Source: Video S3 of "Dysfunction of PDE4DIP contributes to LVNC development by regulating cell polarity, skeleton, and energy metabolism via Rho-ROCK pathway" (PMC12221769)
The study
The authors compare cardiomyocytes made from human induced pluripotent stem cells (hiPSC-CMs) of LVNC patients and normal subjects, and change PDE4DIP levels in rat H9C2 cells and in primary cardiomyocytes from neonatal Sprague-Dawley rats, to examine cell polarity, cytoskeleton and energy metabolism.

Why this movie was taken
It documents the living cardiomyocyte cultures used in the study. By file order it most likely shows primary cardiomyocytes isolated from rat hearts within 3 days of birth and grown in DMEM/F-12 with 10% serum. This is unsure: the legends list two items for three files, and hiPSC-CMs (LVNC or normal) about 30 days after induction cannot be excluded. No treatment is stated. It is a single-panel transmitted-light view, apparently without fluorescent markers, so brightness and colour report no molecule. No labels, clock or scale bar are visible; frame interval, magnification and playback speed are not given.

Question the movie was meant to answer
Is there any movement in the cultured cells, and if so, where in the field and with what pattern over time?

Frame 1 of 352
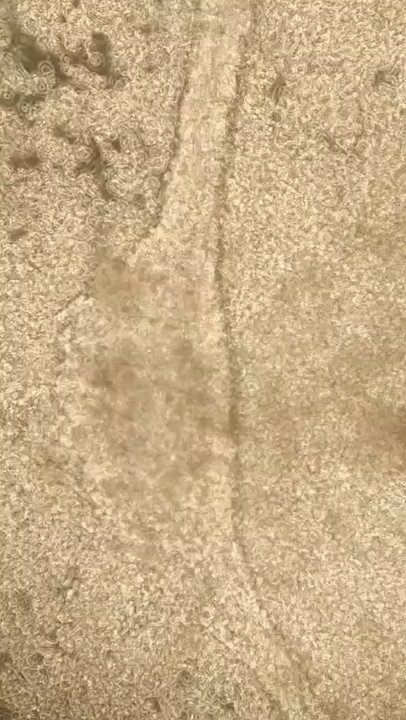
The culture is a dense sheet of heart cells whose origin remains open: neonatal rat cardiomyocytes and human stem-cell-derived cardiomyocytes are both possible. One companion movie of the study shows a similarly crowded sheet, the other a sparse culture of spread and rounded cells, so file order is a poor guide to identity. Cells carpet nearly the whole field here, too crowded for single outlines or sarcomeres to be made out. A long cord of tissue crosses the sheet and widens midway into a darker, denser patch. Since contrast comes only from transmitted light, this patch is probably thicker, with cells piled up or drawn together by their own tension, though a fold in the sheet would look similar. The dark clumps beside the cord's narrow part may be dead or rounded cells, and non-muscle cells such as fibroblasts may be mixed in.

In other cardiomyocyte cultures, an action potential lets calcium in through L-type channels, which triggers further release from the sarcoplasmic reticulum; calcium binds troponin, myosin pulls on actin, and the cell shortens until calcium is pumped away. Gap junctions pass the impulse on, so connected cells can beat as one without any nerve. The movie asks whether this culture moves, where, and with what rhythm, which bears on the cytoskeleton and energy supply that PDE4DIP is suspected of affecting.

A single frame cannot show beating, so the sheet's contractile state is still unknown; the cord and its patch serve as landmarks for detecting any shortening.

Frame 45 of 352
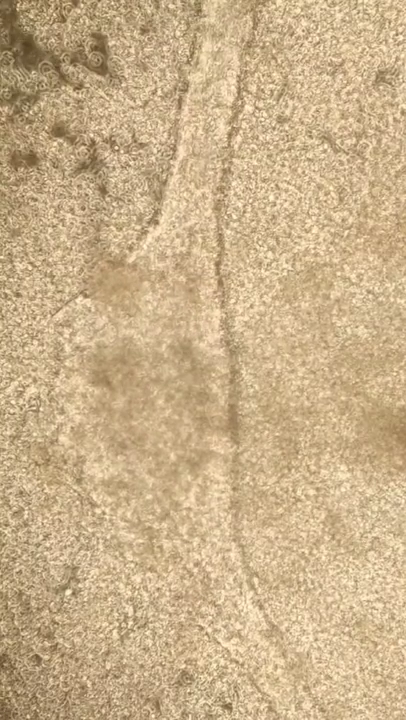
The culture beats as the movie opens. Within the first frames the narrow cord swings away from the clumps, reaches about a fifth of its own width from rest near frame 8, and is back by about frame 16. The small dense spot below its shoulder and the attached strand travel about half as far, the patch a little less, and the clumps very little, while the sheet beyond the cord's far margin stays put. A sliding camera would carry everything equally, so cells in or beside the cord are probably shortening and dragging softer tissue along; calcium would then be pumped away, myosin would release actin, and the stretched tissue would recoil. The start of this contraction was not recorded.

The sheet then rests, with no further excursion up to frame 45.

The clumps beside the narrow cord also pale and shrink in outline as it returns. The change coincides with relaxation, so tissue that was bulging or tilted out of focus has probably settled back; cell death or detachment need not be involved. The clumps' apparent size is therefore a poor guide to how many cells they contain.

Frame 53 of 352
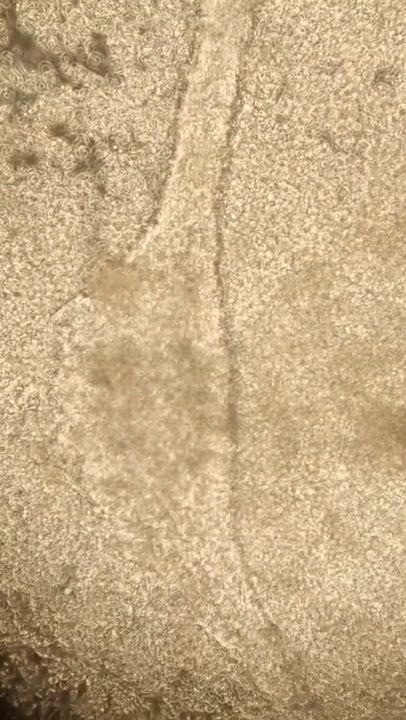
The sheet stays relaxed after its opening beat. The cord holds its course and width, its dense patch keeps its outline, and a small bright body, probably a rounded cell or debris, stays put among the cells on the clump side of the cord's far end. Cells pulling on one another would shift these landmarks, as they did in the first beat.

The only new event is a shade that enters over the cells at the edge of view near that bright body, deepening and spreading inward over the last few frames. A contraction could darken cells by thickening them, but it should also drag their neighbours, and here the surrounding cell texture dims or gains relief without being drawn in. The shade is therefore probably a change in the light path, such as a camera slipping off the eyepiece axis, and not a wave of excitation.

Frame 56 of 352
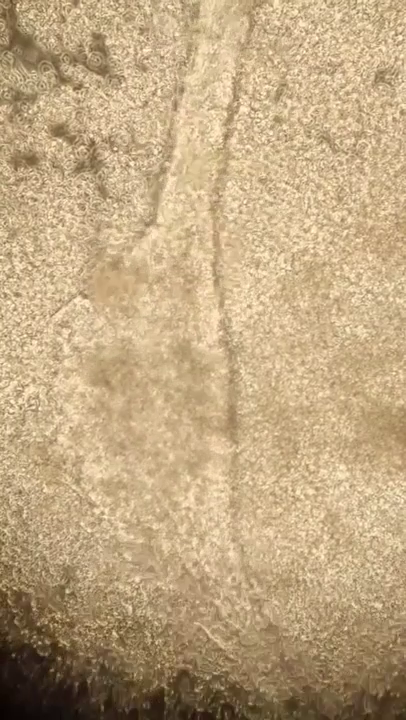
A second beat begins in the cord. After two frame steps without change, its narrow part jumps toward the clumps in a single step, the far margin by about a twelfth of the cord's width, and its shoulder above the dense patch goes from a smooth curve to a sharper angle. The small spot below the shoulder and the strand beside it shift slightly too, whereas the clumps and the sheet beyond the cord hardly move, so the whole field has not slid. Such an abrupt start is what a calcium rise engaging myosin would produce, and it probably reflects cardiomyocytes shortening in the cord or on its clump side.

This start differs from the opening beat, whose recorded part ran away from the clumps, but the beginning of that one was not seen.

The shade deepens over the near edge in the same step. It had already been deepening for several frames while the cord stayed still, so a changing light path does not explain the movement by itself. The recoil of this beat is still to come into view.

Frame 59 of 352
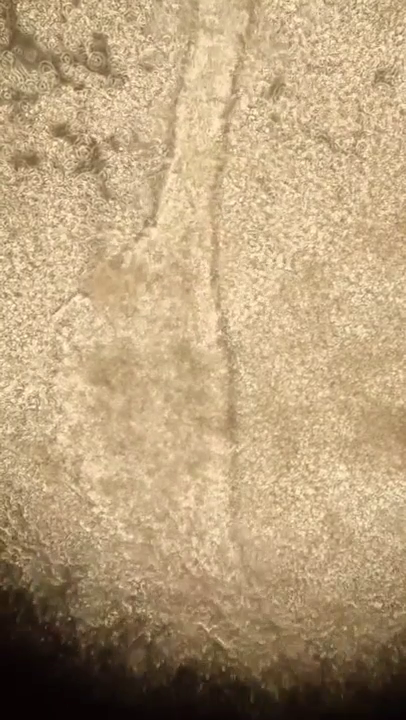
The beat reaches its first turning point. The cord's narrow part moves further toward the clumps, by about an eighth of its width at the far margin around frames 57–58, and has begun to come back by frame 59. The small spot under the shoulder follows about a third as far and the patch barely at all, while the clumps hold their places. Cells between the clumps and the cord are therefore being squeezed together, either because they shorten or because the cord is pushed onto them. In sheets of human stem-cell-derived cardiomyocytes, contraction can start at several sites and need not follow the order of electrical excitation (PMC7511828), so one part of the tissue may win a brief tug-of-war before another.

The fine texture of the cord changes during the movement, so it probably also tilts or lifts, and the distance seen in the plane may not be all of it.

The shade surges inward, mainly in the last step, hiding cells at the near edge. The small bright body dims with hardly any displacement, so the cells there are being masked rather than pulled.

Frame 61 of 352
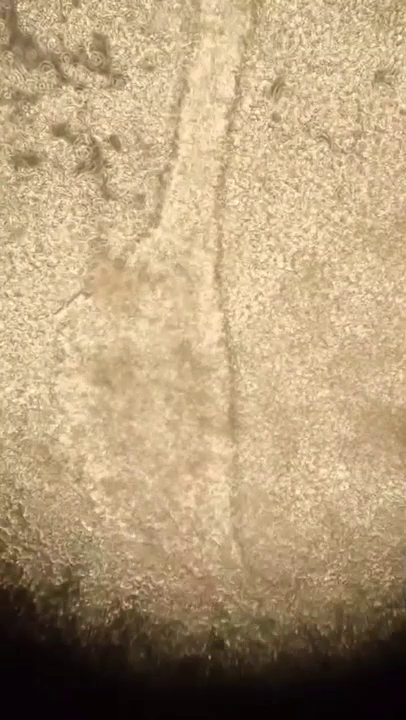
The cord swings back from the clumps, and its beat is already passing through the resting position. By frame 61 the far margin has almost regained its place and the near margin lies slightly beyond it, the kink in the far margin straightens, and the shoulder above the dense patch softens. The spot and strand travel the same way, but the sheet on the other side of the cord does not, so the field has not slid. Because the near margin overshoots rest instead of stopping there, passive recoil alone is a poor explanation; other cells, perhaps along the cord's far flank, are probably pulling now.

The nearer clumps look broader and darker again, as they did in the opening beat, and shift only slightly. Tissue bulging or tilting with the contraction would change their focus this way.

The shade keeps creeping inward and now hides the small bright body. It spreads steadily in one direction while the cord reverses, so the two are separate events.

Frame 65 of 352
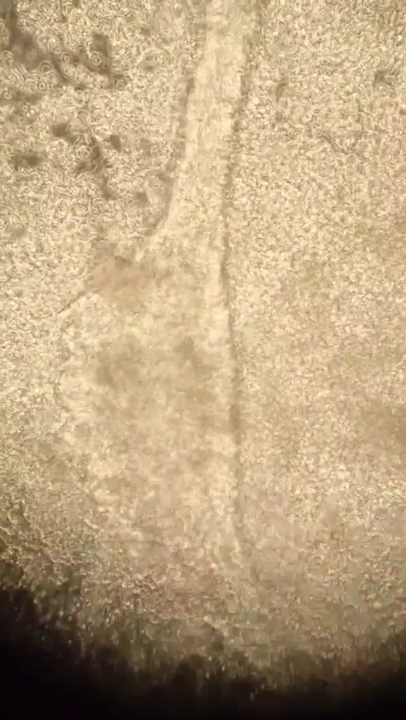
The beat enters a second, larger phase in which the cord is pulled past its resting position, away from the clumps. By frame 65 its near margin lies about an eighth of its width beyond rest, and the shoulder opens from an angle into a smooth slope. The movement is no longer confined to the cord: the small dense spot and the strand are carried almost as far as its margins, and the patch follows. The sheet beyond the far margin still barely moves. The tissue on the clump side is therefore being stretched, while cells along the cord's far flank are pressed together and are probably the ones shortening. Calcium is likely still raised here, since muscle that had let go should settle at rest rather than cross it.

The dark spot beside the cord, which appeared with the bend, fades now, perhaps as squeezed cells flatten again.

The shade barely moves until the last step, then draws back from the near edge, uncovering cells. The cord was already travelling before this, so the light does not drive it.

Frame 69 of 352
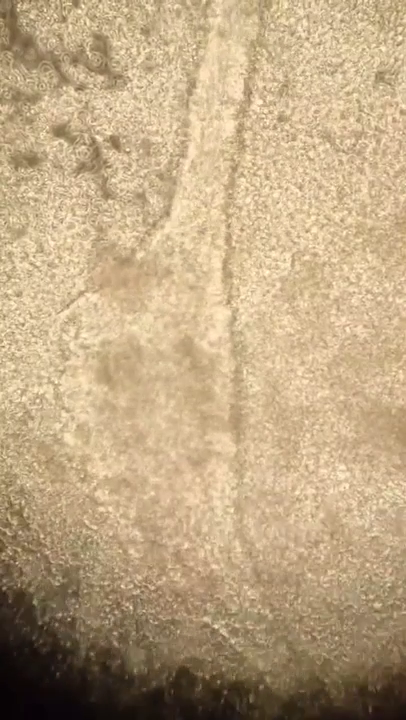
The cord reaches the far end of its swing: near frames 67–69 its near margin lies about a fifth of its width beyond rest, the same extreme as in the opening beat some 60 frames earlier. The near margin has moved slightly more than the far one, so the cord is probably also a little narrower. The small dense spot, the strand and the patch have been drawn the same way and begin to turn back, while the clumps move little and the sheet beyond the cord hardly at all. This is the likely peak of shortening, with cross-bridges still holding tension before calcium is cleared; a cord at resting length would not stand so far from its resting place.

The shade retreats further, and the shoulder's edge and the thin strand sharpen. Because the opening beat made a similar swing without any such shade, the light is not the cause. The small bright body and the cells near it begin to reappear in place, confirming that they had been masked rather than lost.

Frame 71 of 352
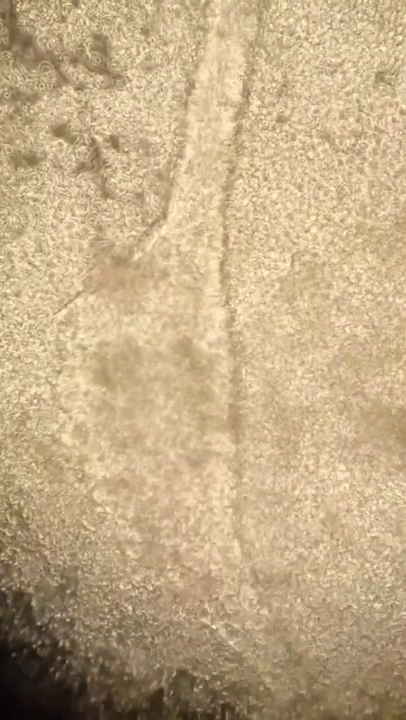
The cord starts to relax, moving back toward the clumps from the far end of its swing. Over these two steps both margins return by roughly a quarter of the distance they had travelled, and the spot, strand and patch by about half of theirs; the shoulder tightens from a slope toward its resting angle. This is the closing part of the same beat and not a new bend, because the cord is still on the far side of its resting position. In other cardiomyocytes, SERCA and the sodium-calcium exchanger clear calcium, myosin releases actin, and stretched elastic elements pull the tissue back. The broad patch and strand return ahead of the cord, which suggests that tension is released first in the tissue around them.

The shade is retreating from the near edge and uncovering cells, whereas it was advancing when the beat began. Movement under both light changes makes illumination an unlikely cause. The clumps and the far sheet stay put.

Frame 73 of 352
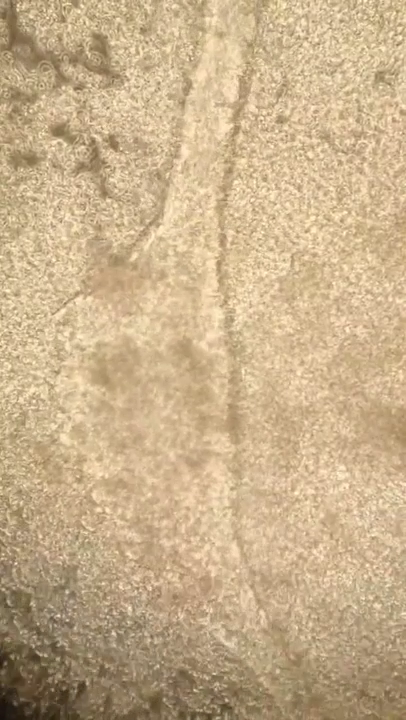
The cord relaxes quickly toward its resting place. In these two steps its narrow part covers nearly half of its whole excursion, both margins together, and the small dense spot, the strand and the patch are almost back. The clumps and the sheet beyond the cord hardly move. The return is smooth and slows as rest is approached, which fits elastic recoil of tissue whose myosin has let go as calcium falls.

The clumps pale and their outlines tighten at the same time, as at the end of the opening beat. The tissue beside the cord is probably coming back into focus as it flattens.

The shade is withdrawing quickly, and the cord's margin beyond the patch becomes clearer as it does. Cells at the near edge are uncovered in place, without being pulled, so they were not taking part in this contraction to any visible degree.

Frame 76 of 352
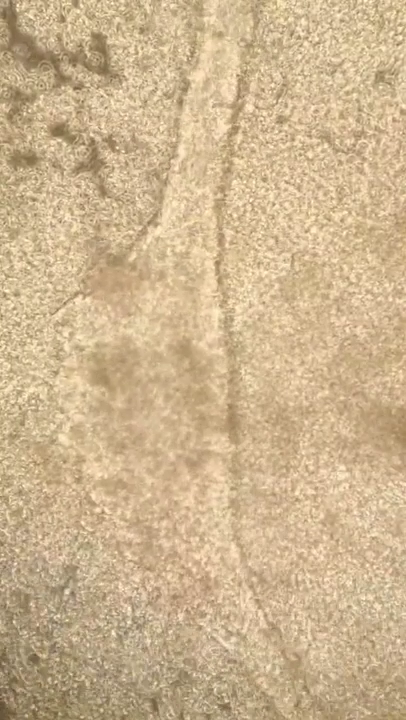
The beat is ending. The cord's narrow part drifts the last small distance toward its resting place, the spot, strand and patch have settled, and the shoulder regains its resting angle. From the first jump to near-complete relaxation the contraction has taken about twenty frames: a few frames toward the clumps, about ten in the swing away, and the rest in the return. A sudden start followed by a slowing return is the usual outline of a cardiac twitch, in which force rises faster than calcium can be cleared. The cord lies close to where it was before the beat, so the cells keep no obvious lasting shortening.

The shade has nearly cleared, and the cord's margin beyond the patch can now be followed almost to the near edge. Cells there regain their fine texture in place, without rebounding as released muscle should, so they were masked rather than contracting. Two beats have now been seen, with their extremes about 60 frames apart; one interval does not establish a rhythm.

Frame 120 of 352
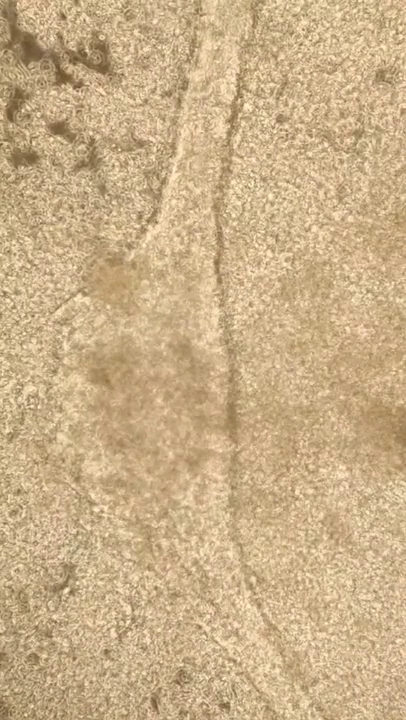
The culture rests after its second beat. By about frame 80 the narrow cord has settled, and then cord, spot, patch and clumps keep their places without any excursion; only a very slow drift, shared by the whole field, remains. If the earlier spacing of about 60 frames were a fixed rhythm, the next contraction should be starting by now, and none has. In other cardiomyocyte cultures, connected cells fire when some of them drift to threshold and excite the rest, so a late beat means that no such impulse has reached this tissue, or that it did not trigger visible shortening.

The near-edge cells are fully uncovered early on and then stay stable. The small bright body sits in place beside a dark clump, probably a rounded cell or debris attached to the sheet, confirming that these cells were masked and not pulled or lost. The cord now shows both margins beyond the patch, so it probably runs on as a continuous band of tissue.

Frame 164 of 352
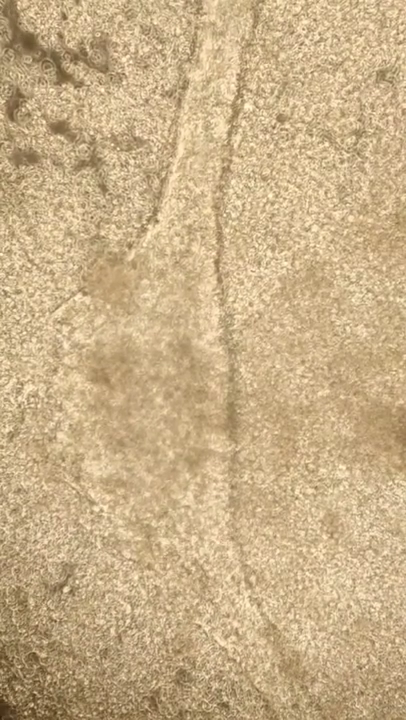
The culture stays silent through the time when another beat was due. The narrow cord keeps its course and width, and its shoulder, the dense patch and the clumps hold their places throughout. The two earlier beats each displaced the cord plainly for a dozen or more frames, so a contraction of similar size would not be missed here. The tissue is therefore pausing, and the earlier interval of about 60 frames is not being kept. A pacemaking site may have fallen silent, or impulses may be failing to enter the cord; calcium cycling without visible shortening cannot be excluded. Cultured murine heart cells also show irregular intervals with occasional long pauses (PMC9541716).

The only progressive change is the shade, which returns gradually over the near-edge cells on the clump side, most strongly at the end. These cells darken and gain surface relief, but the small bright body and the dark clump beside it are not drawn inward. Contracting cells should tug such neighbours, so slightly oblique light is the better explanation. This time it returns without any movement of the cord, so the two need not go together.

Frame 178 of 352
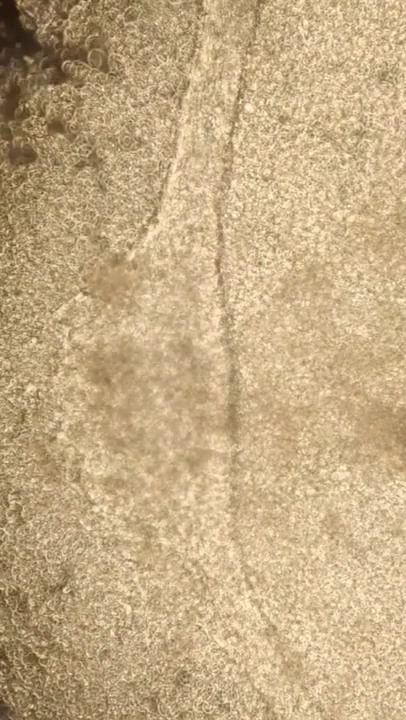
The pause continues: both cord margins, the shoulder and the dense patch hold their places throughout, with no shortening and return. The cells were able to bend this tissue earlier, so they are probably relaxed and waiting for an impulse rather than too weak to contract, although electrical silence and blocked conduction cannot be told apart here.

The shade now shifts along the clump side, easing over the near-edge cells and falling abruptly on the clumps in the last steps. The clumps darken, yet their spacing from one another and from the cord is unchanged. Contraction strong enough to darken these cells by thickening them should pull the clumps together or tug the cord, so more oblique light is the likelier cause.

That light also strengthens the rounded, ring-like outlines around and between the clumps, some of which could already be made out at the start. These are probably rounded cells or blebs lying on the sheet, which supports the earlier idea of loosely attached dead cells or debris, although transmitted light cannot show whether they are alive.

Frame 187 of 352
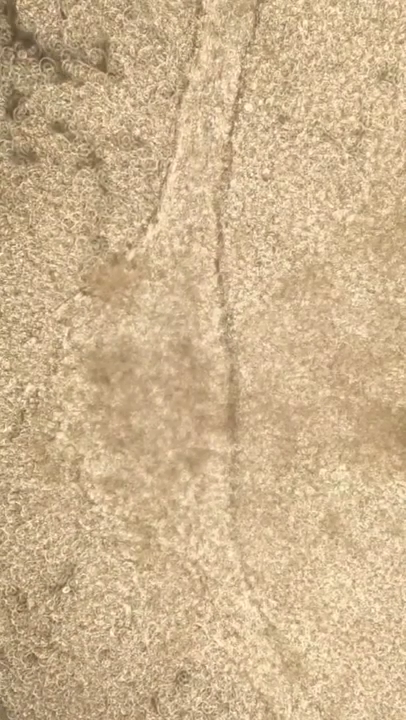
The cord and sheet remain at rest: both cord margins, the shoulder and the dense patch keep their places as the light clears, with no shortening and return. The pause since the second beat has now lasted over a hundred frames, much longer than the interval between the first two.

The clumps pale progressively over the interval and their apparent outlines shrink. Their spacing and their distance from the cord do not change. Relaxing muscle should let its neighbours spring back, so the retreating shade explains this better than cells thinning or detaching. It also confirms that the clumps' darkness is a poor measure of cell mass or death.

The ring-like outlines around the clumps persist in the brighter light, so they are probably real rounded cells or blebs and not a product of the oblique light. Whether they are living myocytes, other cells or dying cells cannot be told from this view.

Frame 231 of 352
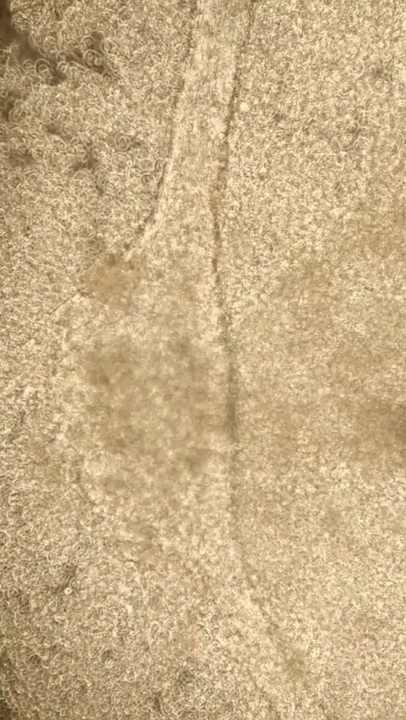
The culture is still pausing, with no contraction anywhere in view. Between about frames 204 and 224 the cord, the clumps and the sheet on both sides of the cord do change place, but they turn together by less than one degree about a point near the dense patch, as a rigid picture would. Muscle would pull some cells more than their neighbours, as in the earlier beats, so this is the camera or dish turning; the patch and strand seem still only because they lie near the centre of the turn. The slight creep of the cord toward the clumps is therefore neither sustained tension nor settling of the tissue.

The ring-like bodies near the clumps and along the cord's flank keep their outlines. Late shading darkens the outermost clumps without drawing their neighbours in.

The tissue has now gone about 150 frames without a beat. A lost impulse, rather than exhausted or detached muscle, is the simpler guess, since nothing in the cord's shape has changed, but the movie reports no electrical activity.

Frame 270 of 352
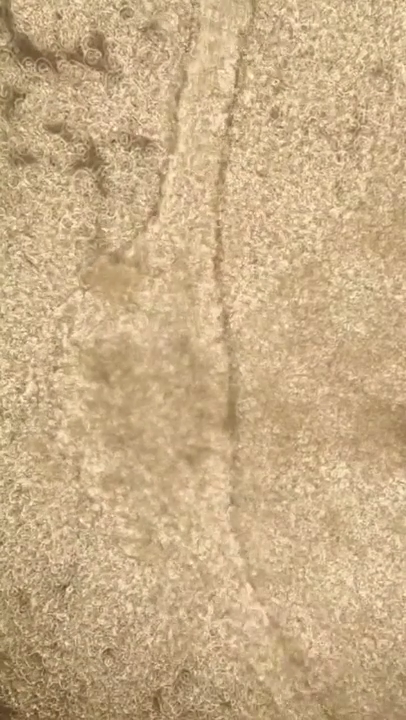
The long pause ends: the cord beats again at frame 243, and a further beat starts only about 21 frames later. In the first, the narrow part jumps toward the clumps within a few frames, swings about a fifth of its width past rest in the opposite direction by frames 254–255, and is nearly back by 262. The spot, strand and patch follow in the away phase, the clumps slightly, and the far sheet hardly at all. This repeats the course of the beat at frame 56 closely, which supports the same muscle contracting along the same path, with calcium rising and then being cleared.

The second begins near frame 264, as soon as the cord has relaxed. It too starts toward the clumps, but the cord also slides lengthwise, away from the patch, and it is already returning by frame 270. Such an early beat may be an extra impulse from another site; in murine cardiomyocyte cultures both the interval and the origin of excitation can change from beat to beat (PMC9541716). The movie shows the altered motion, not the impulse.

The fine texture of the cord blurs during both beats, probably because the tissue also moves out of focus.

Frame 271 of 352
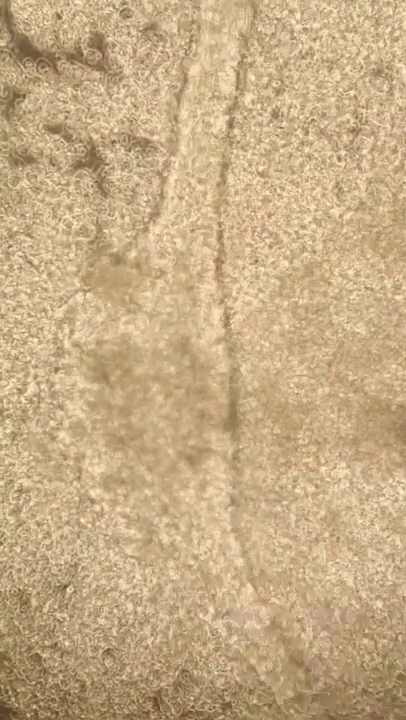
The early beat passes from its first phase into its second. In this single step both margins of the narrow cord move away from the clumps, and the small dense spot and its strand go with them; the near margin is already beyond its resting place while the far margin is just reaching it. The patch shifts less, and the clumps and the sheet beyond the cord stay put, so the whole field has not slid. This is not the start of a twitch: the contraction began several frames earlier with a jump toward the clumps, and the cord is now being carried back through rest.

Cells are probably still shortening, because the passage through rest in earlier beats led straight into the larger swing, but one step cannot show which cells pull.

The near edge darkens slightly at the cord's far end without any cells there being drawn in. Earlier beats also ran without such shading, so it is not needed to explain the movement.

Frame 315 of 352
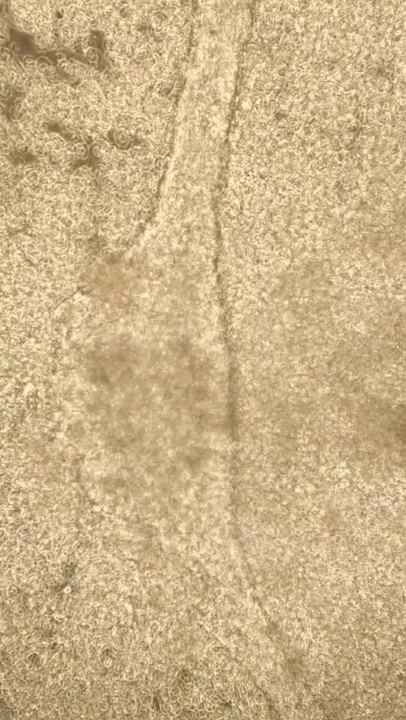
The early beat completes, and its second phase takes an unusual path. The cord is carried away from the clumps and also lengthwise toward the patch, by nearly a quarter of its width at frames 276–278, and the spot, strand and patch move with it. The earlier beats ended sideways with little shift in this direction. Cells nearer the patch or the cord's far end therefore probably took a greater share of the pull, or the impulse arrived from another side. Relaxation then brings everything back by about frame 289, and the tissue rests until the end of the interval.

While the cord is displaced, the clumps and a dark spot above the small dense body look broader and darker; they fade and shrink as it relaxes. Because every beat brings this change, tissue bulging or tilting out of focus with the contraction explains it better than an independent focus shift. The cord's far margin re-emerges in place, showing that it was blurred rather than broken.

The beat was no smaller for following so soon, so calcium stores were apparently not exhausted.

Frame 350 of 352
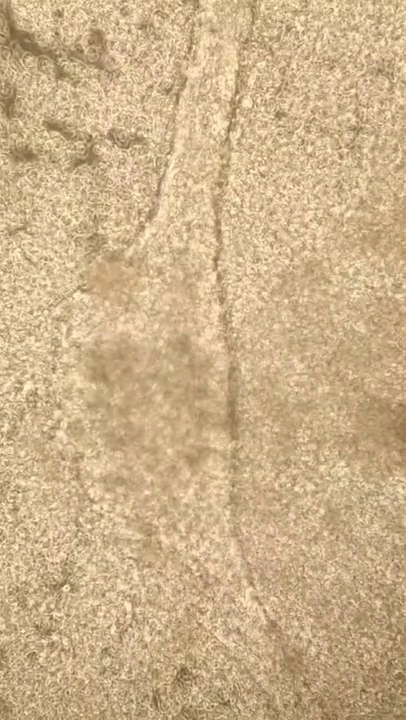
The cord beats once more, following the same course as at frames 56 and 243. After about 28 frames of rest it jumps toward the clumps at frame 318, turns within two frames, and swings about a fifth of its width past rest by frames 328–329, taking the small dense body, the strand and the patch along. It returns more slowly and is essentially at rest by about frame 340, apart from a slight shift of the whole field near the end. The lengthwise slide of the previous, early beat is gone, so the usual path of contraction has been restored, with calcium probably rising and being cleared in the same cells as before.

At the peak the movement is graded: largest in the cord, about half in the patch, small in the clumps and the bright body, and almost absent in the sheet beyond the cord. A camera shift would move all of these equally, so neighbouring tissue is being dragged. All parts start within a frame or so of one another, too close to show a wave spreading through the sheet.

This beat follows the previous onset by 54 frames, near the 60 between the first two, but one short interval and one long pause make the rhythm irregular.

